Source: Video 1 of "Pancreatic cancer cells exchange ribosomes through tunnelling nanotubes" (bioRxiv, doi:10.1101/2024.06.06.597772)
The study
The authors culture the PANC-1 pancreatic ductal adenocarcinoma line and patient biopsy cells, some PANC-1 cultures with the drug gemcitabine, and examine ribosomal components in cells and in tunnelling nanotubes (TNTs), thin membranous connections between cells that run above the substrate.

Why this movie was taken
It is the live-imaging part of the work with PANC-1 cells transfected with RPS9, a small ribosomal subunit protein, carrying a C-terminal HaloTag. Cells had 0.5 µM gemcitabine for 48 h. Leica Stellaris 8 confocal, one merged panel, 30 frames; the caption gives 3.873 s per frame, so about 112 s if all frames are consecutive time points. Scale bar 49.9 µm. Red is probably HaloTag-RPS9 stained with TMR ligand. Green (possibly an actin stain) and blue (possibly a DNA stain) are not identified for this movie. No clock is printed, and whether the focal plane was held constant is not stated.

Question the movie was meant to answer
Where is the labelled RPS9 in and between these cells, and does its position change during the recording?

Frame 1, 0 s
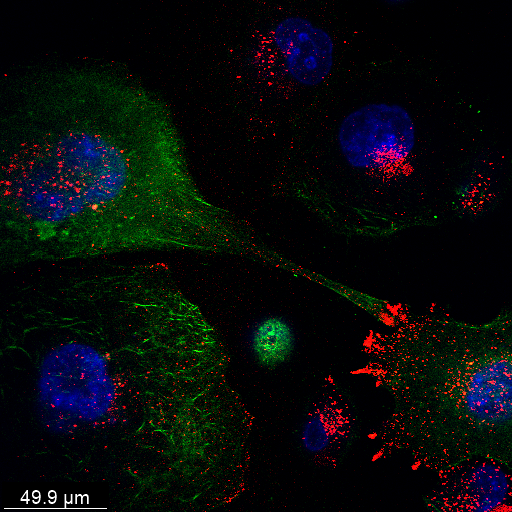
These PANC-1 cells have had 48 h of gemcitabine, a cytidine analogue that stalls DNA synthesis. Their broad bodies and nuclei, several around 30 µm across, fit cells that kept growing without dividing, though there is no untreated comparison here. RPS9 is normally made in the cytoplasm, imported to nucleoli for assembly into small subunits, then exported to translate mRNA. The movie asks whether tagged RPS9 also occupies and moves through connections between cells.

At the start, the probable HaloTag-RPS9 signal is mostly punctate. It gathers beside nuclei, tightly in one cell, with no obvious nucleolar enrichment. Single ribosomes are too small to resolve and would usually give a diffuse haze, so each spot is probably a cluster, a granule or a vesicle holding tagged protein or ligand.

One large cell extends a tapering process to its neighbour, with scattered puncta along it. At roughly 4–5 µm at its narrowest, it is thicker than a typical TNT and could be a cell extension or retraction tail; one plane cannot show whether it hangs above the substrate or is open-ended. The neighbour carries dense RPS9 patches at its protruding margin, including the contact site. Direction of transport, if any, cannot be judged yet.

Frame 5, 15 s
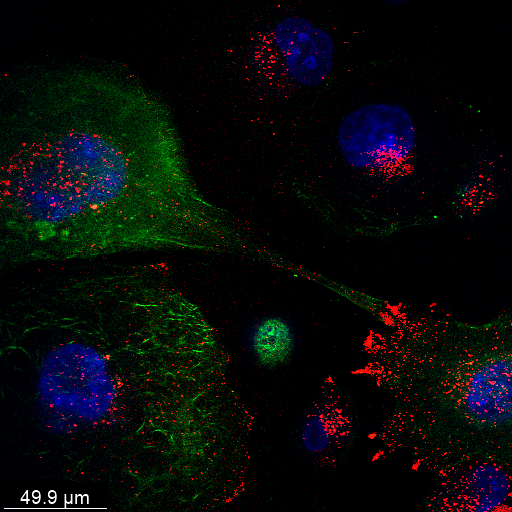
The RPS9-tagged material seems to fall into pools with different freedom: large deposits that stay anchored, larger puncta around the nuclei that mostly keep their places, and fine puncta in the contacted neighbour that largely reshuffle within 15 s. The dense patches on that neighbour's protrusions keep their place and, with slight dimming, their shape. Free ribosomes would exchange by diffusion within seconds, so the lasting patches are probably trapped aggregates, packed vesicles or material stuck to the cell surface. The tight juxtanuclear cluster also holds together, as late endosomes or lysosomes gathered near the centrosome would, though no organelle marker tests this.

The connecting process neither extends nor retracts. About half of its puncta are still within a micrometre of where they began, far more than chance would give, so these are lasting granules that are held or move slowly, not vesicles streaming at 1 µm/s. None can be followed across the contact, so cell-to-cell transfer is not shown. The actin-like signal in the far part of the process falls by more than a quarter, while puncta over the process-bearing cell's nucleus brighten slightly. Bleaching cannot brighten anything, so a small focal shift probably contributes.

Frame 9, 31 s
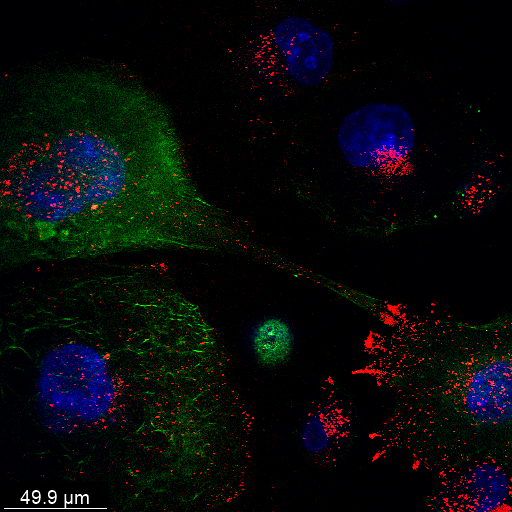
One RPS9-tagged punctum in the half of the process nearer its parent cell begins to creep toward that cell's body, covering about 2 µm in 16 s, while its neighbours stay fixed. At roughly 0.1 µm/s this is far slower than an uninterrupted motor run. It could be a granule hauled with many pauses or carried by rearward cytoskeletal flow. A bright speck beside the shaft and several other puncta do not move, so the whole process is not sliding.

The contacted neighbour keeps its RPS9-tagged deposits at its anchored corners while fine puncta reshuffle in the cytoplasm behind them. The patches sit at the tips of a scalloped margin, where the edge curves inward between points, as it does in cells pulling against adhesions. In other cells, β-actin mRNA near focal adhesions moves as if heavily loaded with ribosomes (PMC4764586), so local translation is possible here, but aggregates or surface-bound label fit equally well. The deposits at the contact dim by roughly a seventh. Patches without a partner dim too, so this is not evidence of delivery into or out of the process. A slight focal shift or bleaching could explain it.

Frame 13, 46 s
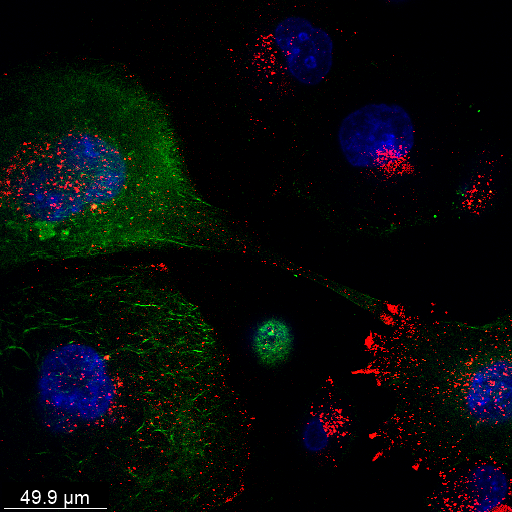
The process carries RPS9-tagged puncta in both directions, slowly. The punctum already creeping toward the parent cell's body moves another 2 µm, while from 35 s another at the broad base advances about 2 µm toward the neighbour. Most other puncta in the shaft hold still, and none reaches the contact. Opposite movements side by side argue against bulk flow of the cytoplasm and fit individually driven granules, though no cytoskeletal marker tests this.

Elsewhere the tagged material stays in the same compartments. In the uppermost cell, the probable DNA stain outlines round bodies that look like nucleoli rimmed by condensed chromatin, and they show no RPS9 enrichment. New small subunits are assembled in nucleoli, so the visible pool is probably not nascent subunits, though a dim nucleolar pool could be hidden by the display. One candidate is lysosomes: ligand-bound HaloTag resists lysosomal proteolysis and persists there (PMC9385206), so it could outlast degraded ribosomes. Puncta overlying other nuclei may simply lie above or below them.

Puncta over the nuclei of the two large cells brighten further, while the margin deposits and the actin-like rim of the large upper cell dim. Opposite changes at different places favour a focal shift toward the nuclei, with bleaching possibly added.

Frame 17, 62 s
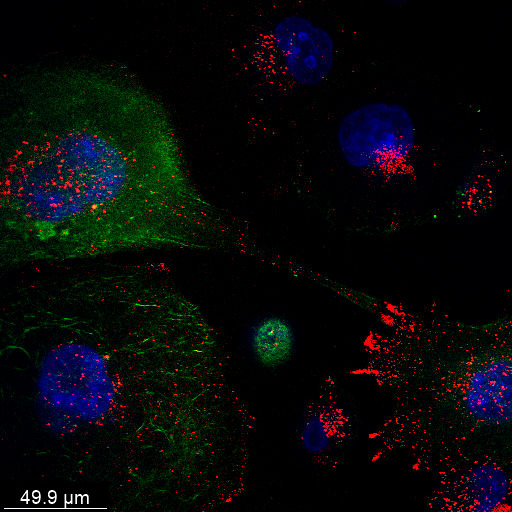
Two RPS9-tagged puncta in the process now move toward the parent cell's body, each by about 2.5 µm in 16 s: the one followed since 19 s and another near the middle of the shaft. The punctum at the base that had been heading toward the neighbour almost stops, and several others do not move at all. Such stop-and-go travel fits granules that engage and release a track. It is steadier than a free diffusive wander, but these are only a few puncta. None crosses the contact, so movement inside the process is shown and transfer is not.

The paired deposits at the contact keep dimming, and the contact region holds about a third less signal than at 0 s. That loss is shared by patches on tips without a partner, so it does not show emptying into the process.

The juxtanuclear clusters change internally without dispersing. Large granules in crowded cytoplasm may diffuse only a micrometre or two per minute, so persistence alone does not prove tethering. The small cell beside the contacted neighbour keeps a similar one-sided cluster next to a nucleus only about 12 µm across in its narrow dimension. This arrangement is therefore not limited to the enlarged cells, although the optical section could cut that nucleus off-centre.

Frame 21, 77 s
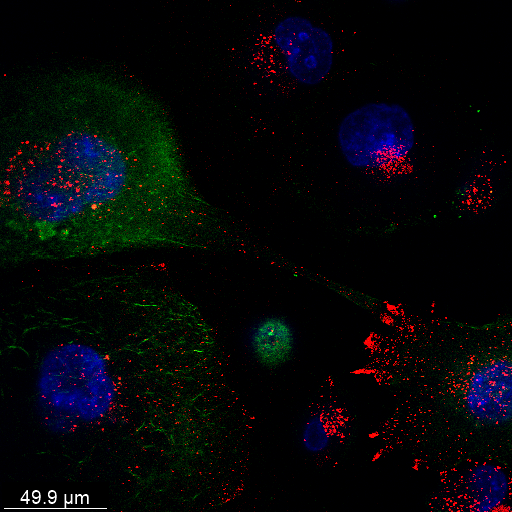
The process-bearing cell holds its larger RPS9-tagged puncta in a loosely fixed arrangement around and over its nucleus, while the smaller spots toward the base of the process reshuffle more. Most of the larger puncta move less than a micrometre in 4 s. That fits large granules or lysosome-like organelles hindered by crowded cytoplasm or held by the cytoskeleton, with few long motor runs.

One stationary body beside the nucleus is bright in the RPS9, actin-like and DNA-like channels alike. A lysosome full of autofluorescent waste would look like this, so not every spot need be tagged RPS9.

Actin-like fibres still converge into the process, as in a tension-bearing extension or retraction tail. The puncta that had been travelling toward the parent cell mostly pause, and another drifts only about 1 µm the same way; none passes to the neighbour.

In this interval the process-bearing cell loses about a fifth of both its RPS9 puncta signal over the nucleus and its cytoplasmic actin-like signal, within a few scans, while nuclear stain falls little. A joint drop after the same puncta had brightened is better explained by a focal shift than by actin disassembly or steady bleaching alone.

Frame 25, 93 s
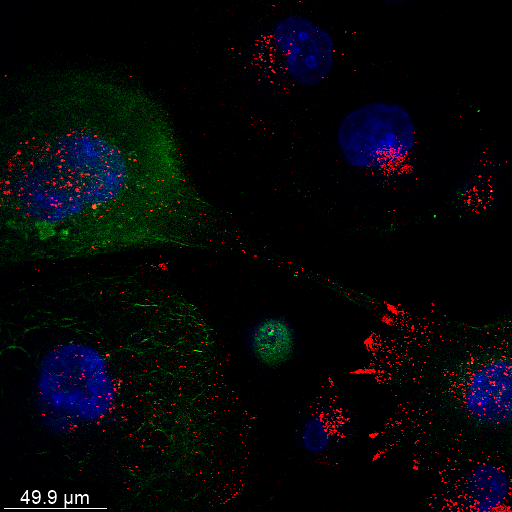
Movement through the process resumes toward its parent cell. A bright RPS9-tagged punctum that had barely shifted for a minute moves about 2 µm, and from 81 s one near the middle of the shaft starts the same way. A punctum at the base stays almost still. These speeds, about 0.1 µm/s, again fit slow or interrupted transport, and nothing crosses the contact.

Of the paired deposits at the contact, the outer one stays fairly compact, while the inner one shrinks and breaks into grains. This fits a crowd of separate granules or vesicles better than one solid aggregate, although dimming below the display threshold would also make it look grainy. Because no grain is seen leaving along the process, loss by transport is not supported.

A rounded body about 19 by 23 µm across, between the cells, carries diffuse actin-like and DNA-like signals but only sparse RPS9 puncta. It could be a rounded or dying cell, perhaps drug-damaged, but it does not visibly bleb or break up here, and no death marker is used. Its scarcity of puncta suggests that tagged material does not simply coat every cell surface.

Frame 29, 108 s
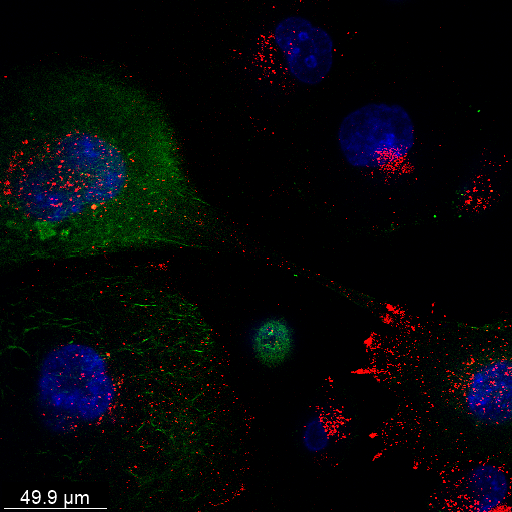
Two RPS9-tagged puncta in the process make their clearest moves yet, in opposite directions. One near the middle of the shaft travels about 3.5 µm toward the parent cell's body. One at the base, nearly still for the previous half-minute, advances a similar distance toward the neighbour. At roughly 0.2–0.3 µm/s they outpace the earlier creep but remain below a continuous fast motor run. Bidirectional stop-and-go movement is what motor-carried granules often do, though dragging by the cytoskeleton is not excluded.

Distance explains why no crossing is seen. The process spans roughly 90 µm, so even at 0.2–0.3 µm/s without pauses a granule would need about 5–8 minutes, several times the recording. Freely diffusing ribosomes would probably need hours. Tagged material therefore moves within the connection, while slow or occasional transfer to the neighbour stays untested.

Juxtanuclear clusters and margin patches hold their places. Puncta over the process-bearing cell's nucleus and its actin-like signal recover slightly after their earlier fall. Bleaching cannot reverse in this way, so focus is still wandering a little, and the dimming of thin regions should not be read as loss of actin.

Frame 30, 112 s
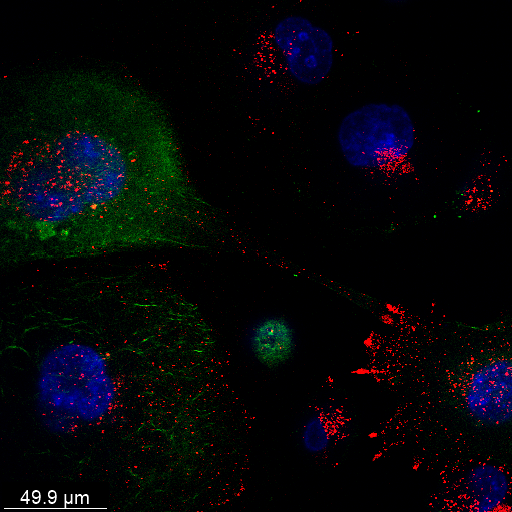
Over this last single scan, the two travelling RPS9-tagged puncta in the process continue the same way: one moves about 1.4 µm farther toward the parent cell, the other about 0.5 µm toward the neighbour. That they keep their headings from one scan to the next supports directed movement over free wandering, but neither is near the contact.

The cells keep their deposits and juxtanuclear clusters in place. In the neighbour's thin margin, a little over half of the fine specks are re-found within a micrometre of their previous positions, several times more than chance would give, and the rest change. Specks there lie only about 2 µm apart, and a granule diffusing at 0.1 µm²/s would wander over 1 µm in 4 s, so many must be slower than that. Those that vanish may have moved, left the focal plane, or been a dim, diffuse ribosome pool sampled by few photons.

Tagged material is thus present and mobile within the connection, but transfer across it is not demonstrated.

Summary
These gemcitabine-treated PANC-1 cells keep probable HaloTag-RPS9 in three places: clusters beside nuclei, dense deposits at one cell's protruding margin, and scattered cytoplasmic puncta. From 0 to 112 s the clusters and deposits hold their positions while fine puncta rearrange locally, as expected if large granules or organelles are hindered and smaller material diffuses.

One cell's process touches its neighbour throughout, and its RPS9-tagged puncta behave individually. Several stay fixed. A few creep toward the parent cell's body, one by about 7 µm between 19 and 81 s and another by about 6 µm between 81 and 112 s. One at the base advances about 7 µm toward the neighbour from 35 s. These moves, mostly 0.1–0.3 µm/s with pauses, fit slow or interrupted transport; the mechanism is not tested. Ribosomes in the process could supply local translation, also untested.

The margin deposits dim from the first half-minute, and the contact region has lost about half its signal by 112 s. Patches without a partner fade as well. Actin-like signal falls most in the process and thin margins, yet puncta over the nuclei of the two large cells brighten until about 46 s before dimming. Bleaching alone cannot do this, so a focal shift probably contributes; slow dispersal of the deposits is not excluded.

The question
The movie answers this partly. Tagged material lies in the cytoplasm, beside nuclei, at margins and along the process (0–112 s), with no evident nucleolar enrichment where nucleoli can be recognised. Whether spots overlying nuclei are inside them is unresolved. Its position does change: fine puncta shift locally, and some puncta within the process can be followed for several micrometres, in both directions. Large deposits stay put.

Transfer is not demonstrated. No punctum can be followed across the contact, most traced travel in the shaft is away from the neighbour, and fading deposits do not show delivery. At the speeds seen, crossing the roughly 90 µm process would take longer than the recording. At about 4 µm, the process is also thicker than a typical TNT; bundles of nanotubes in neuronal cells measured 145–700 nm (PMC6341166). Neither its suspension nor an open end is shown. Signal identity rests on the probable TMR label, without an untransfected control.

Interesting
1. Juxtanuclear clusters occur in large and small cells. They could be lysosomes retaining HaloTag after ribosome turnover, or stress-related granules. Confidence: high for the pattern, low for identity. Test with LAMP1, a stress-granule marker, endogenous RPS9 and rRNA labelling, and autophagy inhibition; include HaloTag-only and ligand-only controls.

2. One neighbour concentrates signal at its pointed margin, including tips without a partner cell. The contact is therefore not required, and this could reflect adhesion-linked translation, aggregates or surface-bound label. Confidence: high for location, low for function. Test with paxillin, rRNA and puromycin labelling, a cell-impermeant Halo ligand, and FRAP for exchange.

3. Puncta in one process creep both ways among neighbours that do not move. This could be motor transport with pauses or cargo dragged by the cytoskeleton. Confidence: moderate for directed movement, low for mechanism. Test with faster z-stacks, microtubule or actin disruption, and photoactivated label in one cell to see whether any arrives in the other.

